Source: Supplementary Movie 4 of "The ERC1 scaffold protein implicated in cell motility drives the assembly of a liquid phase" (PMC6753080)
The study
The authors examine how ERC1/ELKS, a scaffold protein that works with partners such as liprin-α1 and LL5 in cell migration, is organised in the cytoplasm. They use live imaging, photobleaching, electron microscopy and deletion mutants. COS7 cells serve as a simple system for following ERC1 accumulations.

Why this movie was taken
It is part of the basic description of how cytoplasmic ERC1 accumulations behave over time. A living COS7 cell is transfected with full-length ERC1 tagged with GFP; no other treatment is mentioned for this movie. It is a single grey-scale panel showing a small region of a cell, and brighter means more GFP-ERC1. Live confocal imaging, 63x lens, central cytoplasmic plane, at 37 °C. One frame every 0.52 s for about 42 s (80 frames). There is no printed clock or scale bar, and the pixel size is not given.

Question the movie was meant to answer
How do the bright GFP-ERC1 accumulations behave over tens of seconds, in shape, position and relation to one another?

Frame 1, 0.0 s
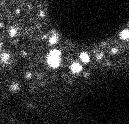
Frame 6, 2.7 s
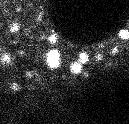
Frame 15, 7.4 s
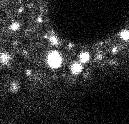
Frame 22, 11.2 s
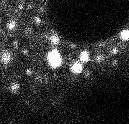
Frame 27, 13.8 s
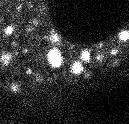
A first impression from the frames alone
Long, reversible delay before a fast ERC1 merger. Seen: the two bodies touch or nearly touch from about 2.7 s, with clear gaps near 14, 20 and 24 s. They keep separate outlines until about 29 s, then form a broad neck within about 1.5 s that does not reopen. Established: simple low-viscosity droplets normally begin to coalesce soon after their surfaces truly meet. Inference: an event before internal flow sets the pace, such as draining cytoplasm from between them, removing a surface coat, or reaching the same focal depth. ERC1 condensates might then be kept apart by a barrier that the cell could regulate. The merger itself is expected of liquid-like material; the delay is the less explained part.

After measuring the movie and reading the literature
Two ERC1 droplets part, re-approach, then fuse
In one filmed pair, two droplets of the scaffold protein ERC1 sit side by side, drift slightly apart, come back together and then fuse within about a second, but the images are too blurred and clipped to say whether they touched earlier and were held back.

The movie shows what its legend says: two cytoplasmic ERC1 droplets fuse. The question was whether they had already been touching for about 27 s, so that some barrier had to be removed first. The test this needs, real surface contact over time in three dimensions, cannot be run on one clipped plane. The substitute I built failed: in simulation, zero-gap contact and thin necks look the same as separation. So the pixels do not say when the surfaces first met.

What is seen, in one pair of one: two outlines until frame 55-56, a midpoint jump from 158 to 239 in about two frames, no reopening, and rounding up. The distance step at frame 57 (-1.4 px) exceeds every earlier one (maximum 0.94 px), as expected if surface tension begins to pull there (inference).

The wait is not one long contact. The pair is near in frames 3-25, farther apart in 26-48 (14.0 against 12.6-13.0 px), turns by roughly 17°, and closes again from frame 49, about eight frames before the neck. This favours ordinary encounter-limited fusion.

Three measurements go the other way. Frame 6 was as close in projection as frame 56 and did not fuse. Frames 9, 16, 19 and 25 are 36-45 grey levels brighter at the midpoint than their distance predicts, against single-frame noise of about 15; brief contact could do that, as could shape or depth changes. And in Supplementary movie 5 one pair sits side by side for about 6.5 s before merging as it closes. Against a general delay, the lower-left pair in the main movie merges as it closes, without visible stalling. In all, 2 of 3 merging pairs wait side by side in projection, and 0 of 3 have proven earlier contact.

The paper shows this pair in Fig. 1e and another in Fig. 3b, and measures relaxation after contact in 22 fusions; I found no pre-fusion waiting time in the passages read. Its Fig. 1e panels look spaced by the printed numbers in frames rather than seconds, so all durations may be off about two-fold. The nearest ideas elsewhere are encounter-paced fusion of nuclear speckles and simulated barriers to merging.

Verdict: a real fusion after jostling, separation and re-approach. Encounter-limited coalescence is the leading account (about 55%), unequal depth next (20%), and a barrier possible (20%); its regulation by the cell is untested. Cause and mechanism remain open.

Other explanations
1. Different depths until about frame 56 (20%): explains frame 6 and also needs no barrier. Only one plane exists; areas vary 10-15%, with A2 falling from 132 (frames 14-25) to 121 (49-56), so a modest depth shift is possible. Untested.
2. Barrier at or near contact: film drainage, coat, membrane or filament (20%). For: frame 6, the bright-midpoint early frames, the movie 5 wait. Against: a 12 s separation interrupts the wait, the lower-left pair shows no stall, no contact proven, no second channel.
3. Weak tethering by a structure near the nucleus that keeps the pair within 12-14 px (5%). Untested.
Display blur and clipping are not a rival for the merger, which is real, but they make the apparent early touching uninterpretable in either direction.

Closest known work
Nearest: PMC6753080 (source, opened in part): same pair, same fusion; quantifies relaxation, not the wait. Left as new: only a frame-by-frame description of near, apart, near again, then fusion in one pair.
PMC9424315 (opened in part): nuclear speckles encounter, collide and fuse, paced by cytoplasmic forces and obstacles. Same encounter-limited idea; differs in nucleus and oocyte.
PMC8613291 (opened in part): simulated chromatin-imposed entropic barrier to nucleolus coalescence, dumbbell transition state. Same barrier idea; differs in compartment and method.
PMC11788481 (opened in part): simulated kinetic arrest of sticker-spacer droplet merger; no cell imaging.
PMC11053090 (only abstract passage returned): surface properties and stability against coalescence in coacervates.
PMC8316449, PMC8514506, PMC8988007: search summaries only, not opened. No paper on ERC1 fusion delay was found in the searches.

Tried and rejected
Halo-sum test of contact: rejected after its positive control, because zero-gap contact and thin necks read the same as separation. An earlier draft of this report leaned on it; that support is withdrawn. First two-Gaussian fit hit a position bound; distances re-measured by weighted centroids, but the axis angles still come from it. Exponential aspect-ratio fit (τ about 9.4 s) had its plateau at the bound and is not used; if right, relaxation is slower than the paper's 4.53 s mean. Threshold merge/split counts flicker with noise on the main pair. Lower-left fit after frame 77 is degenerate.

